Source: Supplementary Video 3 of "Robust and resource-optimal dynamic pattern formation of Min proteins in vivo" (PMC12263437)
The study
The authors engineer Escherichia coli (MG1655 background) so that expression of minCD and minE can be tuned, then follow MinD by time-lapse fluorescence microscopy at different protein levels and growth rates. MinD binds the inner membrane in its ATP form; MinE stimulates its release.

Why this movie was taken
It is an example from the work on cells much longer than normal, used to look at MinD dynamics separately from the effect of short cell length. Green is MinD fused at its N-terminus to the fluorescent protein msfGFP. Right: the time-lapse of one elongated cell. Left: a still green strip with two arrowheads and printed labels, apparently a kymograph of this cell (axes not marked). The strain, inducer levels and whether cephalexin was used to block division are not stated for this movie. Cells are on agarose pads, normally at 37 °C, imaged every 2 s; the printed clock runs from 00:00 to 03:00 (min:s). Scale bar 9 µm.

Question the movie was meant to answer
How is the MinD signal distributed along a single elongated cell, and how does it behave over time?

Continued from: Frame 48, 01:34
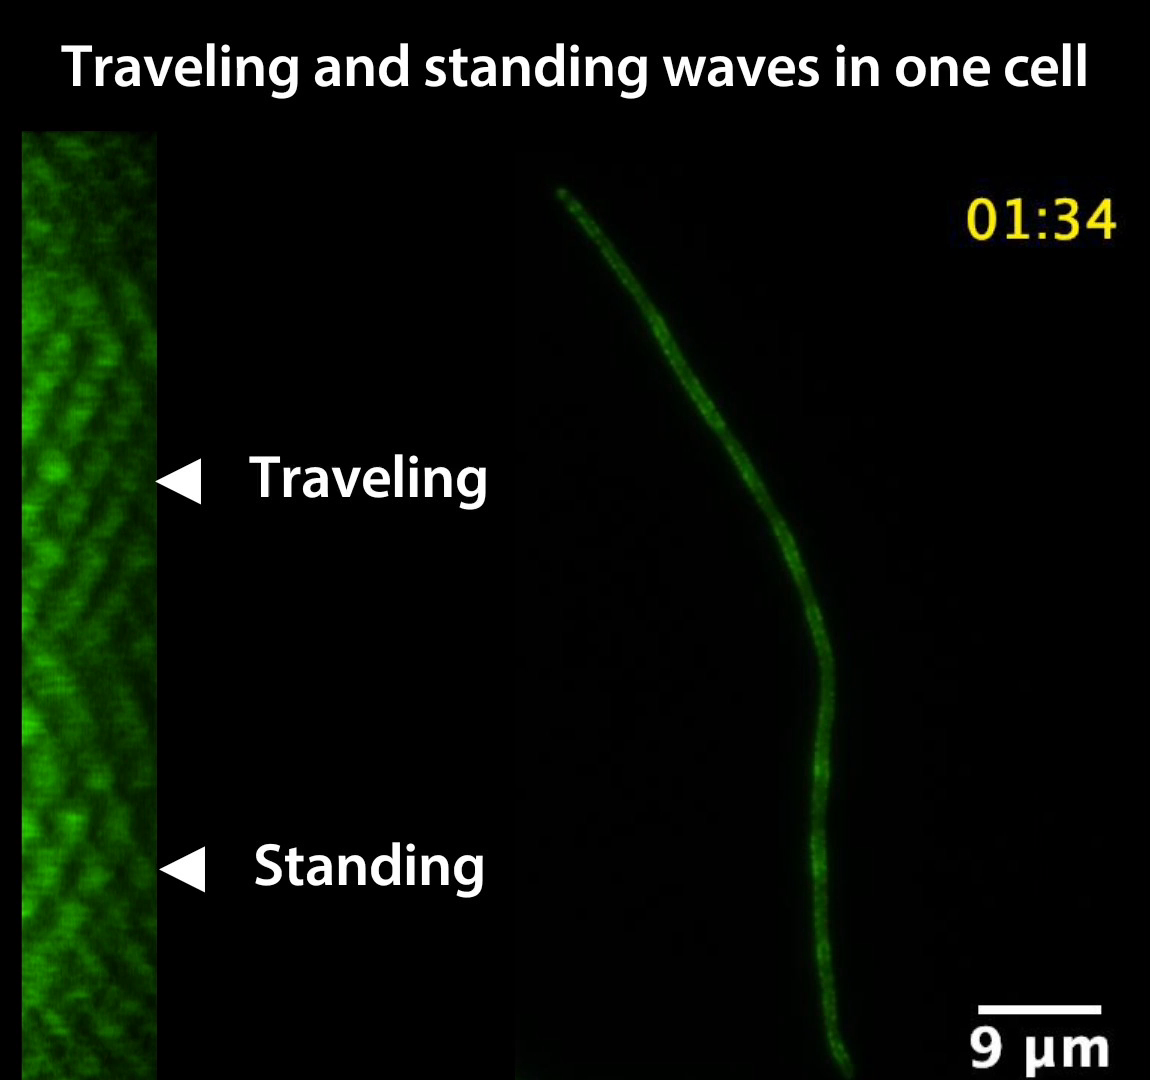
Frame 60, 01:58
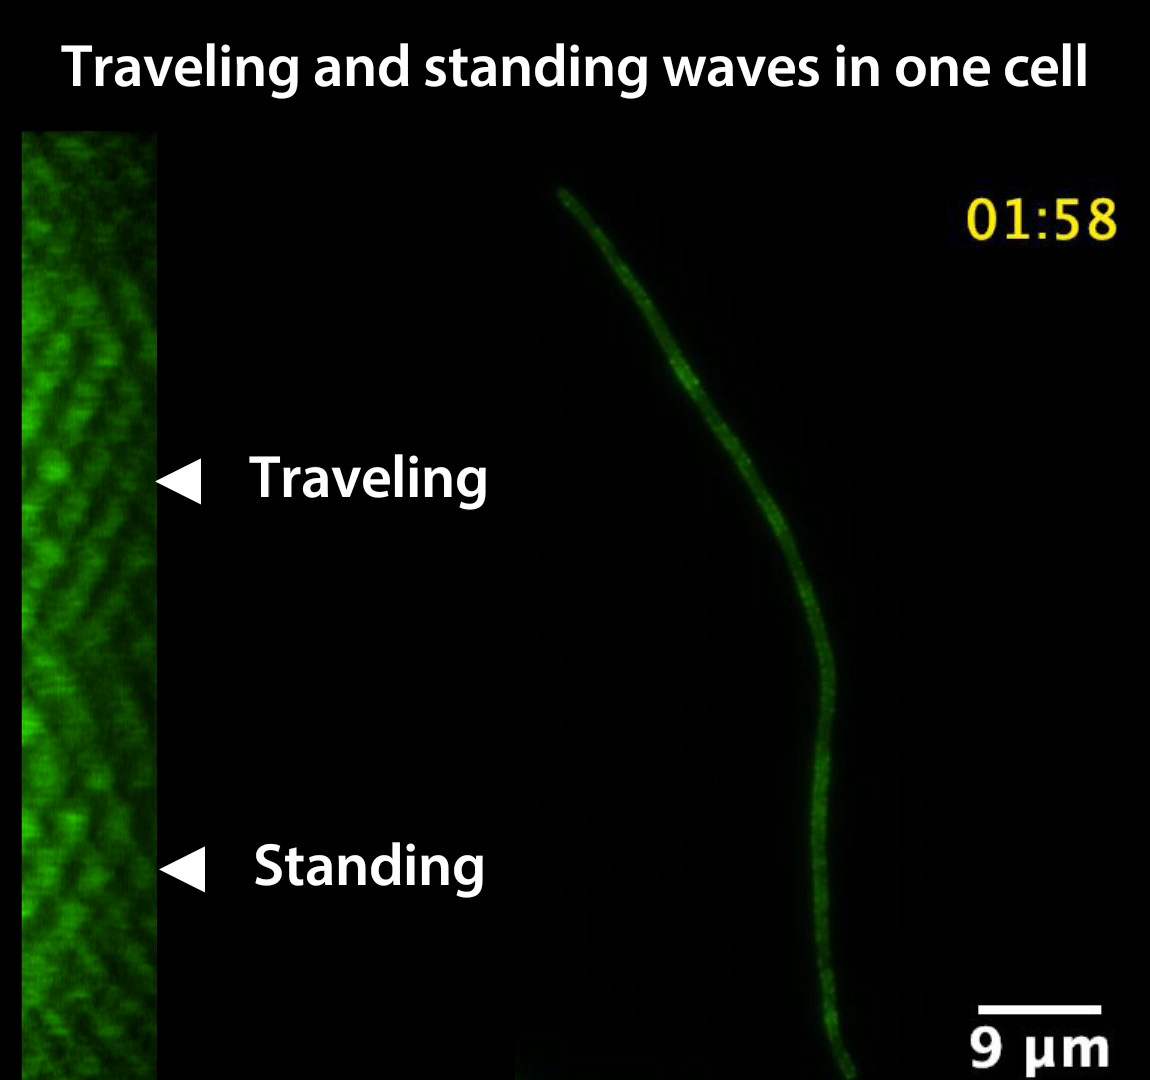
The two halves of the filament now differ more clearly: the upper MinD zones travel together toward the upper pole, while the lower ones hold and then even out. The leading upper zone moved about 3 µm poleward and compacted, mostly by 01:46-01:50. The next ones followed by about 2–3 µm, staying 6-7 µm apart and distinct. Zones that move without first dissolving fit a traveling wave, with MinE probably stripping each rear while recharged MinD-ATP binds ahead. The speed is about 0.1-0.13 µm/s.

Below the bend, the two peaks that arose by 01:34 were strongest near 01:40 and stayed put until about 01:50. MinD then left the lower one and spread into the gap between them, and another patch gathered nearer the lower pole. This looks like the start of another standing-wave swap. The last standing peak in that gap was strongest near 01:08, so half a cycle takes a little over 30 s, and one spacing per full cycle gives about 0.11 µm/s, the same as the upper speed. Probably the same reaction cycle drives both modes, differing in how phase is arranged along the cell.

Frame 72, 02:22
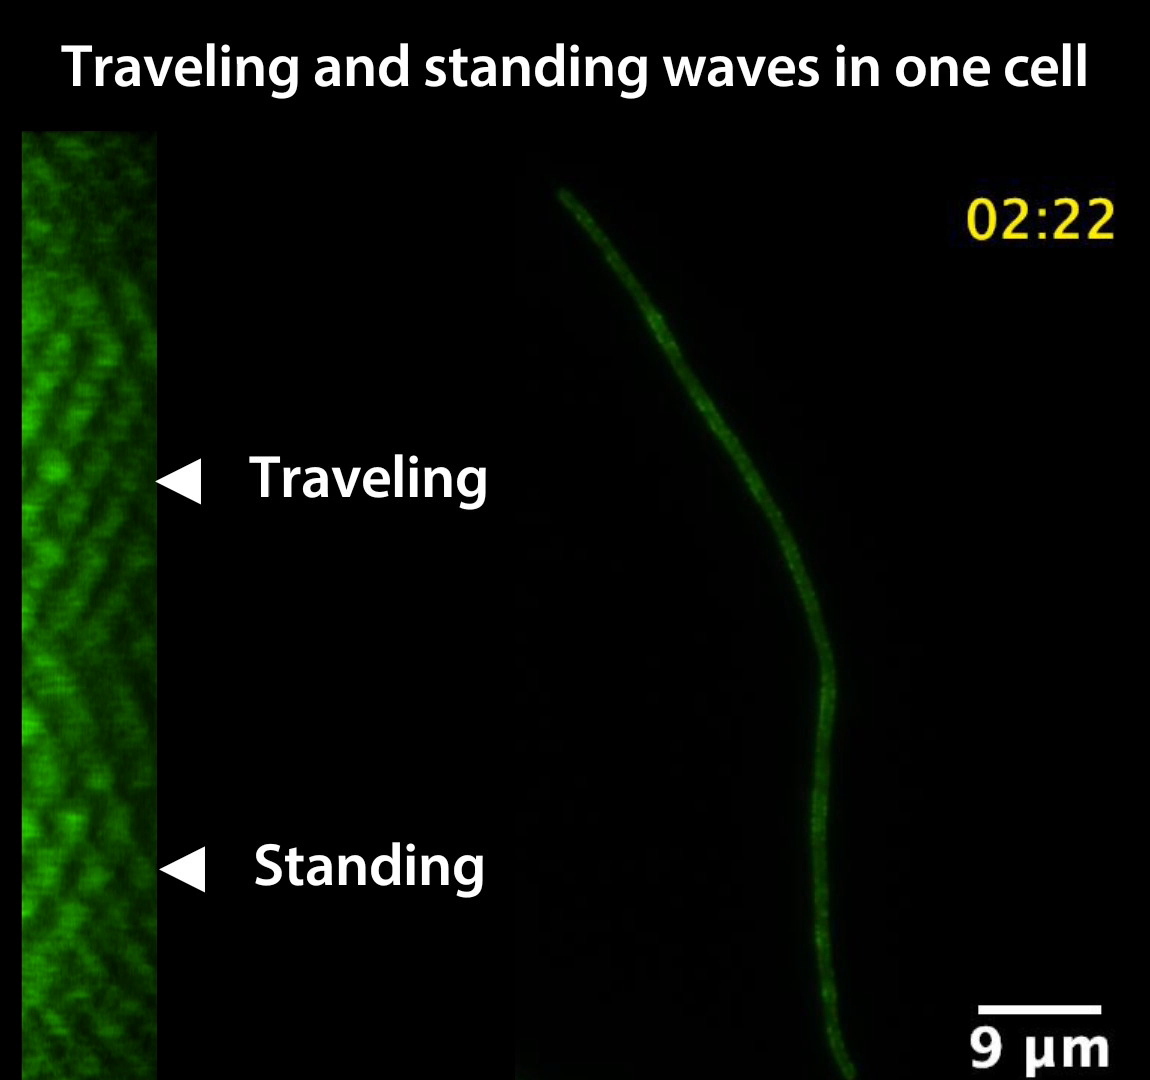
In the upper filament, most MinD zones again shift toward the upper pole, while below the bend MinD completes the swap that began by 01:58. The zones behind the leading one crept up and then stepped, about 3 µm in all, at roughly 0.12 µm/s. The leading zone behaved differently: it held until about 02:06, then weakened in place, while from 02:06 a new zone grew about 5 µm closer to the pole and edged slightly away from it. The upward wave therefore seems to end here, some 16 µm short of the pole, where MinE probably strips the old patch and recharged MinD-ATP binds the membrane beyond.

Just above the bend a new zone formed by about 02:00 and moved about 2 µm toward the lower pole, at 0.1 µm/s, repeating the downward travel seen there a cycle earlier. Below it, MinD condensed into one strong zone by about 02:10, held its place until 02:18, then softened. Holding and fading in place fits a standing wave better than slow travel. A weaker zone nearer the lower pole slid a few micrometres toward it. The whole filament is at little more than half its starting signal, probably from bleaching, so only relative changes are reliable.

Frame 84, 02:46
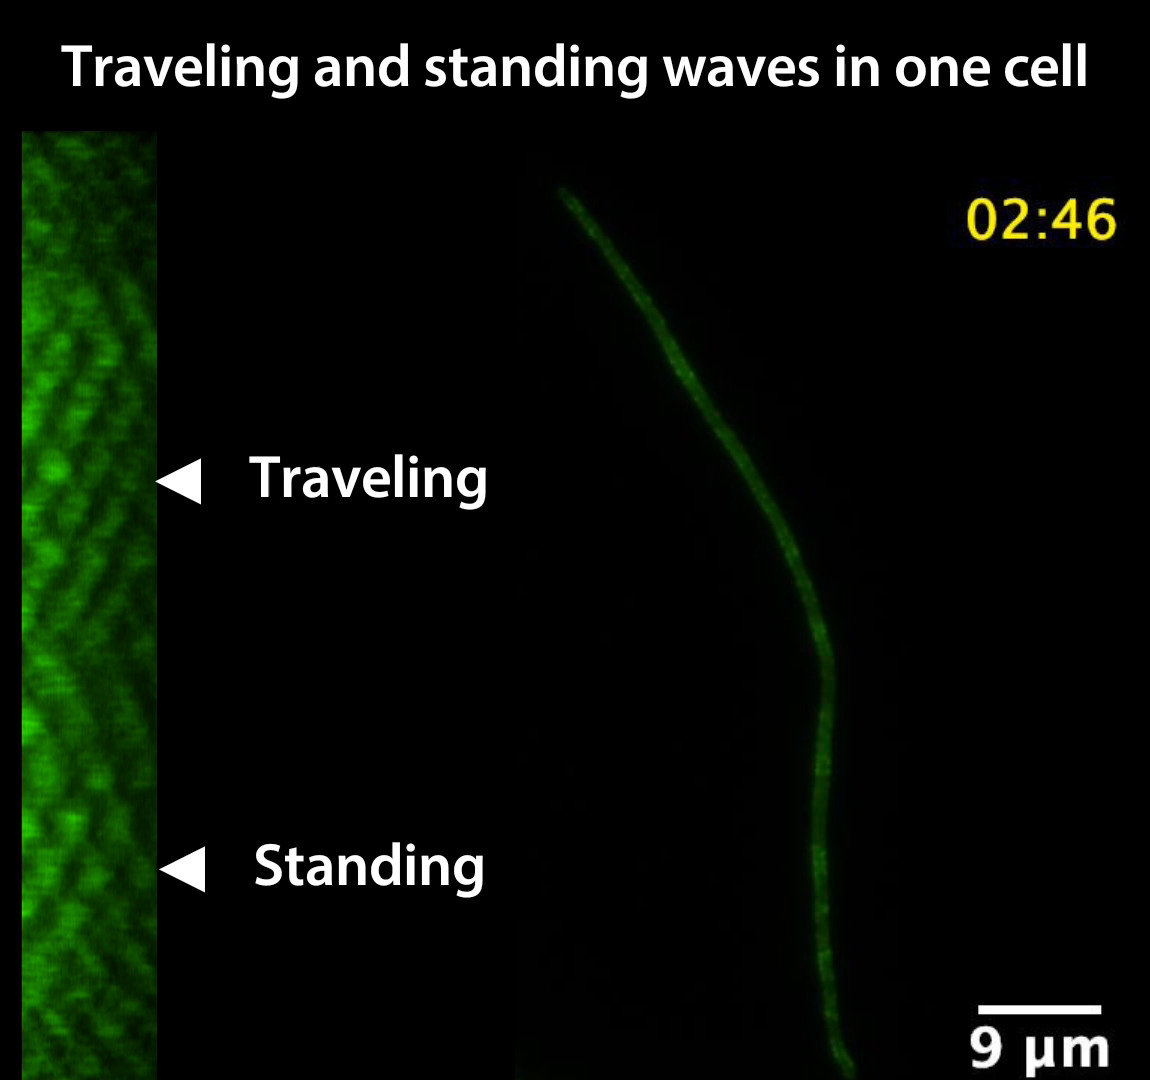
Below the bend, MinD has swapped back to the flanks of its last peak, which is the clearest sign yet of a standing wave there. The zone that softened after 02:18 is now a relative gap. MinD has gathered about 3.5-4 µm to either side of it, with a third peak nearer the lower pole, all roughly 7 µm apart. Because that zone had itself filled the gap between the 01:34 peaks, this completes about one full cycle in 60-70 s, so half a cycle takes just over 30 s. The zone moving down through the bend ran into the upper of these flanks by about 02:40, so that peak gained MinD as the traveling zone arrived.

In the upper filament, contrast is lower and the shifts are harder to follow. The second zone mostly held until about 02:34, then weakened. The leading zone slid away from the upper pole, and by 02:46 MinD had gathered between their old positions, again about 16 µm from the pole. Movement from the pole side meeting the upward pattern would explain this, although local exchange could contribute. A zone just above the bend, present by about 02:32, stayed put. Probably MinE release and MinD rebinding run at a similar pace in both halves.

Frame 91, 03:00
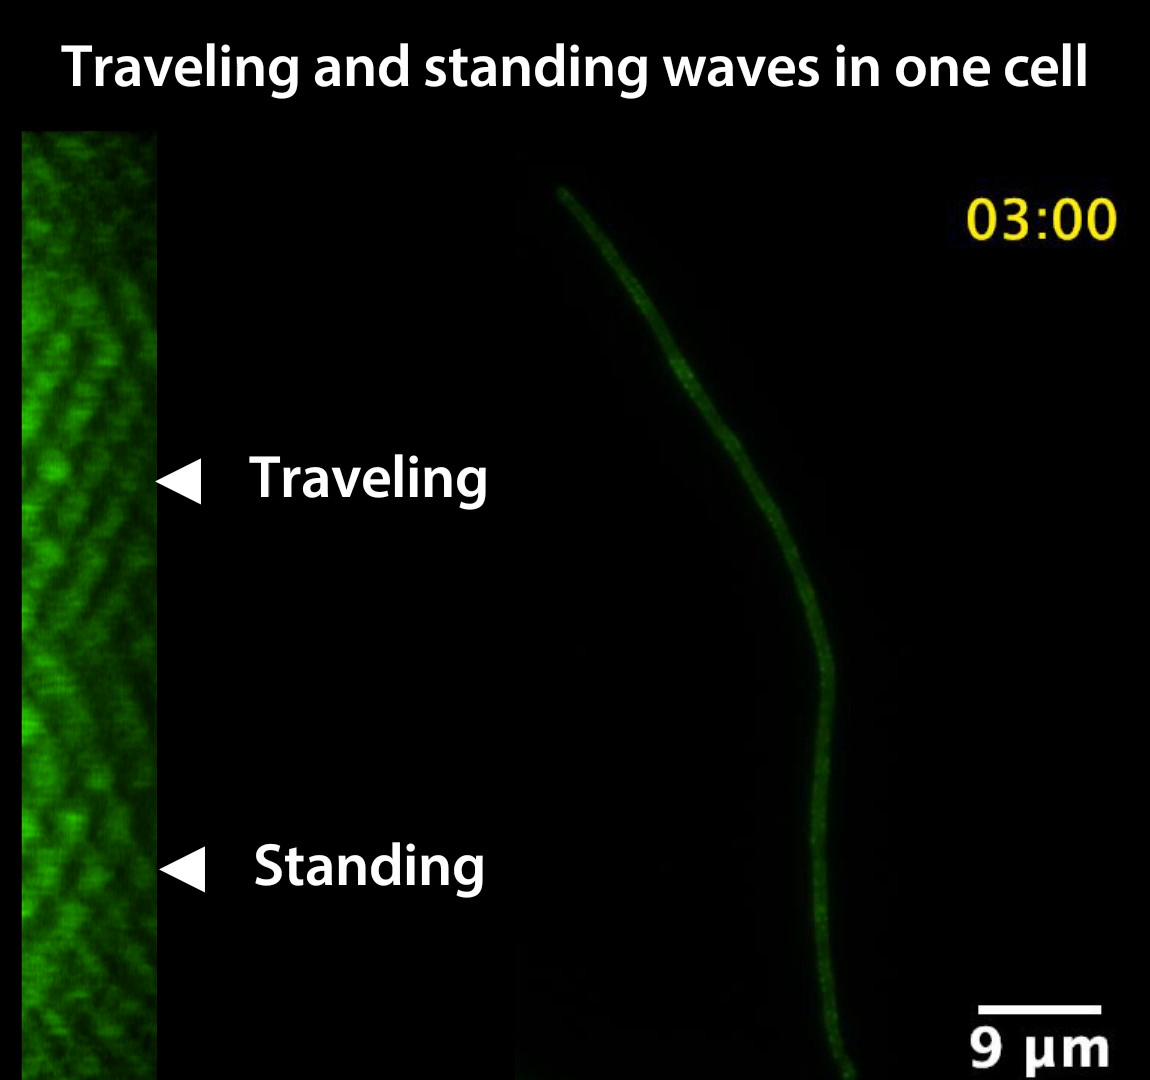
MinD is leaving its latest zones below the bend, so the standing region enters another nearly even phase as the movie ends. The three peaks seen at 02:46 soften roughly in place, and by 03:00 a faint enrichment lies between the lower two. Probably MinE is releasing MinD from the old peaks while recharged MinD-ATP starts to bind the gaps. The timing fits a half-cycle of just over 30 s, but the recording stops before new peaks are established.

In the upper filament, the leading MinD zone sharpens by about 02:50 and then holds its place, with no clear poleward travel. The zone just above the bend persists until about 02:52 and fades, leaving weak MinD on both sides of it by 03:00: about 3 µm further up and 2 µm further toward the bend. That is how a stretch from which waves leave in both directions would behave, though local exchange would look similar and the dim signal makes these last shifts uncertain.

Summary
MinD-ATP binds the inner membrane cooperatively and recruits MinE, which triggers its release. Released MinD must recharge with ATP before rebinding, and this delay spreads it along the cell. In this roughly 70 µm filament, the circuit built several MinD zones about 6–8 µm apart. MinE was not imaged, so its role here comes from other work.

By 00:18 the stretch below the bend was nearly even, and by 00:34 zones had re-formed largely in the former gaps. Above the bend, MinD then shifted toward the upper pole, in steps at first (00:58–01:12) and as a cleaner wave at 01:12–01:58, at about 0.1 µm/s. This upward wave began just above the bend and ended about 16 µm short of the upper pole. From the same starting stretch, zones also moved the other way, through the bend toward the lower pole (about 00:24–01:24 and 02:00–02:36). Beyond the bend, peaks held from 01:02 to about 01:20, MinD moved to their flanks by 01:34, refilled the middle by 02:10 and returned to the flanks by 02:46. That is one cycle in about 60–70 s. By 03:00 these peaks were softening again. The signal more than halved, probably from bleaching, while the pattern kept turning over.

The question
The movie answers this well for one cell. MinD forms repeated, partly depleted zones along the filament rather than a single polar cap, and they keep exchanging. Below the bend, peaks and gaps swap in place with an even phase between (00:18, 00:48, 01:24, about 01:56, 02:26), as in a standing wave. Above it, 01:12–01:58 best supports travel toward the upper pole; the first minute was more mixed, and the weak contrast after 02:22 leaves single shifts uncertain. Travel is not all one way, because waves leave the stretch above the bend in both directions. The labelled strip matches this cell's own MinD record, with the upper pole at the top and time running left to right; its bands slant upward near "Traveling" and alternate near "Standing". One cell and under three cycles cannot show what selects each mode.

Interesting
1. Waves leave a stretch about 38 µm from the upper pole, just above the sharpest part of the bend, and the standing zones begin beyond the bend. Curvature, a local difference in Min protein or nucleoid layout, or simply the starting phase could set this. The location is fairly clear, the cause unknown. Straight and bent filaments in microchannels, with MinD and MinE both labelled, would test it.

2. Spacing and pace agree in both halves: the pattern repeats every 60–66 s, and one 6–7 µm spacing per cycle gives about 0.11 µm/s, the speed of the traveling zones. One reaction cycle may drive both modes, differing only in phase arrangement. In other work, models of the same circuit gave standing or traveling waves depending on protein level and length, and living cells showed transient travel while one standing pattern changed to another (PMC3854456). Phase maps from longer recordings of many filaments, at varied MinE:MinD ratios, would test it.

3. MinD remains in the gaps, with about half the signal of the zones, so its depletion is only partial. MinC riding on this residual MinD might keep restraining FtsZ between zones, or the time-averaged pattern might still leave permissive sites. Partial depletion is fairly sure, though blur and cytoplasmic MinD contribute; its effect is a guess. TIRF imaging of MinD with labelled FtsZ in these filaments would test it.

